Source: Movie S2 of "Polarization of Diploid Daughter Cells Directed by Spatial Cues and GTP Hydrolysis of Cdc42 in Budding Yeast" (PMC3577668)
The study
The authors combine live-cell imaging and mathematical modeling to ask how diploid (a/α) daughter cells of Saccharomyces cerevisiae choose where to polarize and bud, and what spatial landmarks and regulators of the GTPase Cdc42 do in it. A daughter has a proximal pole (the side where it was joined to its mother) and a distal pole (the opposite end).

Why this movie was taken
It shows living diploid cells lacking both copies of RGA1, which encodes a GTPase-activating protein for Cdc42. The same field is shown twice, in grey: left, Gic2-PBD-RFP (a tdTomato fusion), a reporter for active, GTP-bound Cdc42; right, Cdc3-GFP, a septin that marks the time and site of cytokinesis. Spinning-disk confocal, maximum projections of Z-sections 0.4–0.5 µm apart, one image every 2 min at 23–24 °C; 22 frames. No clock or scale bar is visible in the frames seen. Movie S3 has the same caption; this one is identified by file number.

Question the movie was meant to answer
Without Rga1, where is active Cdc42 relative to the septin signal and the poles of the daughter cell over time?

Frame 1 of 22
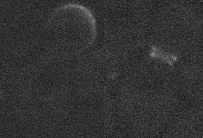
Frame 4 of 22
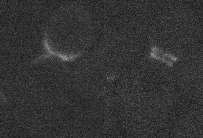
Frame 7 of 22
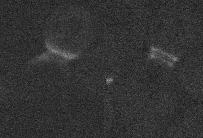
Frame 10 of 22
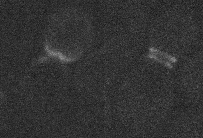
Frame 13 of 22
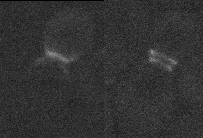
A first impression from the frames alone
Both poles are active together, then the distal one is lost within one 2-minute interval. Seen: a distal crescent alone (1), a faint proximal trace (2), both poles labelled (3), and only a strong proximal zone (4). Nothing returns distally. Inference: the rapid loss as the new site strengthens fits winner-take-all competition for an activator such as Cdc24. Separate timed events, such as cell-cycle shut-off of the bud cortex plus new activation at the neck, would look the same at this sampling.

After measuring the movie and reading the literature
Polarity signal moves from bud tip to neck
In one yeast cell lacking the Cdc42 inhibitor Rga1, the active-Cdc42 signal appears near the neck while the bud tip is still lit and is then lost from the tip within one 2-minute interval; the paper already shows this cell in a figure, and the movies cannot say whether the neck site takes the signal from the tip or the two events are only timed together.

At the end of mitosis in budding yeast, active Cdc42 leaves the bud and appears at the neck. What the movies lack comes first: no activator is labelled, sampling is 2 min, and each movie gives one daughter, so the cause of the change cannot be settled here.

What is seen is clear. In this rga1Δ daughter the distal crescent is strong in frames 1-2, a faint proximal trace appears in frame 2, both are present in frame 3 and only the proximal zone remains in frame 4. The distal arc reads 28.5, 29.2, 23.7, 4.1 and the proximal arc 3.1, 7.1, 15.8, 37.1, with an empty-field SD near 1. Subtracting the cell interior gives the same sequence, and distal never returns. The first reader's observation is confirmed.

Competition for an activator is one reading. All three rga1Δ-background daughters fit it: this cell and the rga1Δ bud8Δ cell switch sharply with the proximal signal starting slightly earlier or together, and the S3 daughter, without a proximal zone, keeps its cap. Both RGA1+ daughters fit it less well. In bud8Δ the distal signal falls 43% over frames 1-5 while the best proximal arc stays at 0.5-1.9 and the interior is steady. In wild type it falls 31% in the first interval with almost no proximal gain. That approaches the reader's refuting result, but not fully: the bud8Δ proximal arc creeps up slightly during the decay, the largest wild-type fall coincides with its proximal rise, and Rga1 may hide neck activity from the reporter. I put timed shut-off at about 50% and competition at about 38%. The reader's own caution, that separate timed events would look alike, is right.

The paper already has the finding. Fig. 4Aa prints this cell, with an arrowhead at 4 min and a legend noting the division site as well as the bud tip. Fig. 1B marks the wild-type equivalent. The text counts the class at 26.3% of 19 movies, and the model assumes that the poles compete. Tip-to-neck relocation, Ras-dependent dispersal of Cdc24 and competition between clusters are also in print.

What is left is small: pole-by-pole numbers, a simultaneous mother-side rise, and an apparent difference in coupling between 3 rga1Δ-background and 2 RGA1+ daughters. With clipped pixels in S1, S3 and S4, that difference is a lead only.

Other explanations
(A) Winner-take-all competition for a shared activator as the main cause: about 38%. For: 3 of 3 rga1Δ-background daughters, the rough distal + proximal balance in the main movie, and competition between polarity clusters shown in G1 yeast (PMC4728132). Against: 2 of 2 RGA1+ daughters begin to lose distal signal before a comparable proximal gain. Not decisive, since Rga1 could hide activator at the neck from this reporter, and S5 also lacks Bud8.
(B) Redistribution of limited reporter rather than of Cdc42 activity: about 10%. For: rough balance in the main movie. Against: its interior is not depleted during the switch (50.8, 50.2, 51.9, 51.1), and S5 loses cortical signal with no matching gain at pole or interior. Totals in S1 and S4 are not usable as a test because of clipping.
(C) Focus, bleaching, display or repeated-frame artefact: about 2%.

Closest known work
PMC3577668 (source; opened): nearest. Same cell, same two-site frame, same competition idea. Left over: numbers for the hand-over and the order of events in the other movies.
PMC4951512 (review; opened at passages): polarity factors including Cdc42 move from bud tip to neck at mitotic exit; Cdc42-GTP falls at cytokinesis with Cdc5 required. No two-pole timing in rga1Δ in the passages read.
PMC7593642 (opened at passages): mitotic Cdc24 is redistributed from bud tip to the daughter membrane through Ras, without Bem1 or Rsr1; a route to tip dispersal without a rival cluster. Not rga1Δ.
PMC4728132 (opened at passages): greedy competition between clusters in rsr1 cells with Bem1 marker; same idea, but G1 clusters, and landmark-guided cells avoided because the cytokinesis signal overlaps one pole.
PMC3582507 (opened at passages): Gic2-PBD-RFP accumulates at the neck in rga1Δ and gps1Δ; distal pole not discussed in those passages.
PMC3730058 (opened at passages): flashes of Cdc42 activity around the neck before cytokinesis, mother cells only.
PMC7328677 (opened at passages): review; Rga1 at the division site.
PMC8116050 and PMC7563139: abstract openings only.

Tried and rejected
Focus, bleaching, repeated frames and saturation as causes in the main movie: rejected. S5 field background (42 to 41) is mostly camera offset and does not test bleaching; the steady cell interior is the better control.
The first profile (top 4 of 9 pixels) had a noise floor near 10 and was replaced by band means and an empty-field null. The septin double-bar detector is unreliable for tilted or separated rings, so no fixed delay from septin splitting to hand-over is claimed. Near-constant total signal as a rule: rejected as untestable, because S1, S3 and S4 have clipped pixels, and only approximate in the main movie.
S3's later drop in the fixed distal arc is partly rotation of the cap, but its brightest arc also dims, 63.7 to 41.2 by frame 16, without a proximal zone. The 'best proximal arc' takes the maximum of five positions and is biased upward.
A check and part of a check failed on coding errors and were rerun.

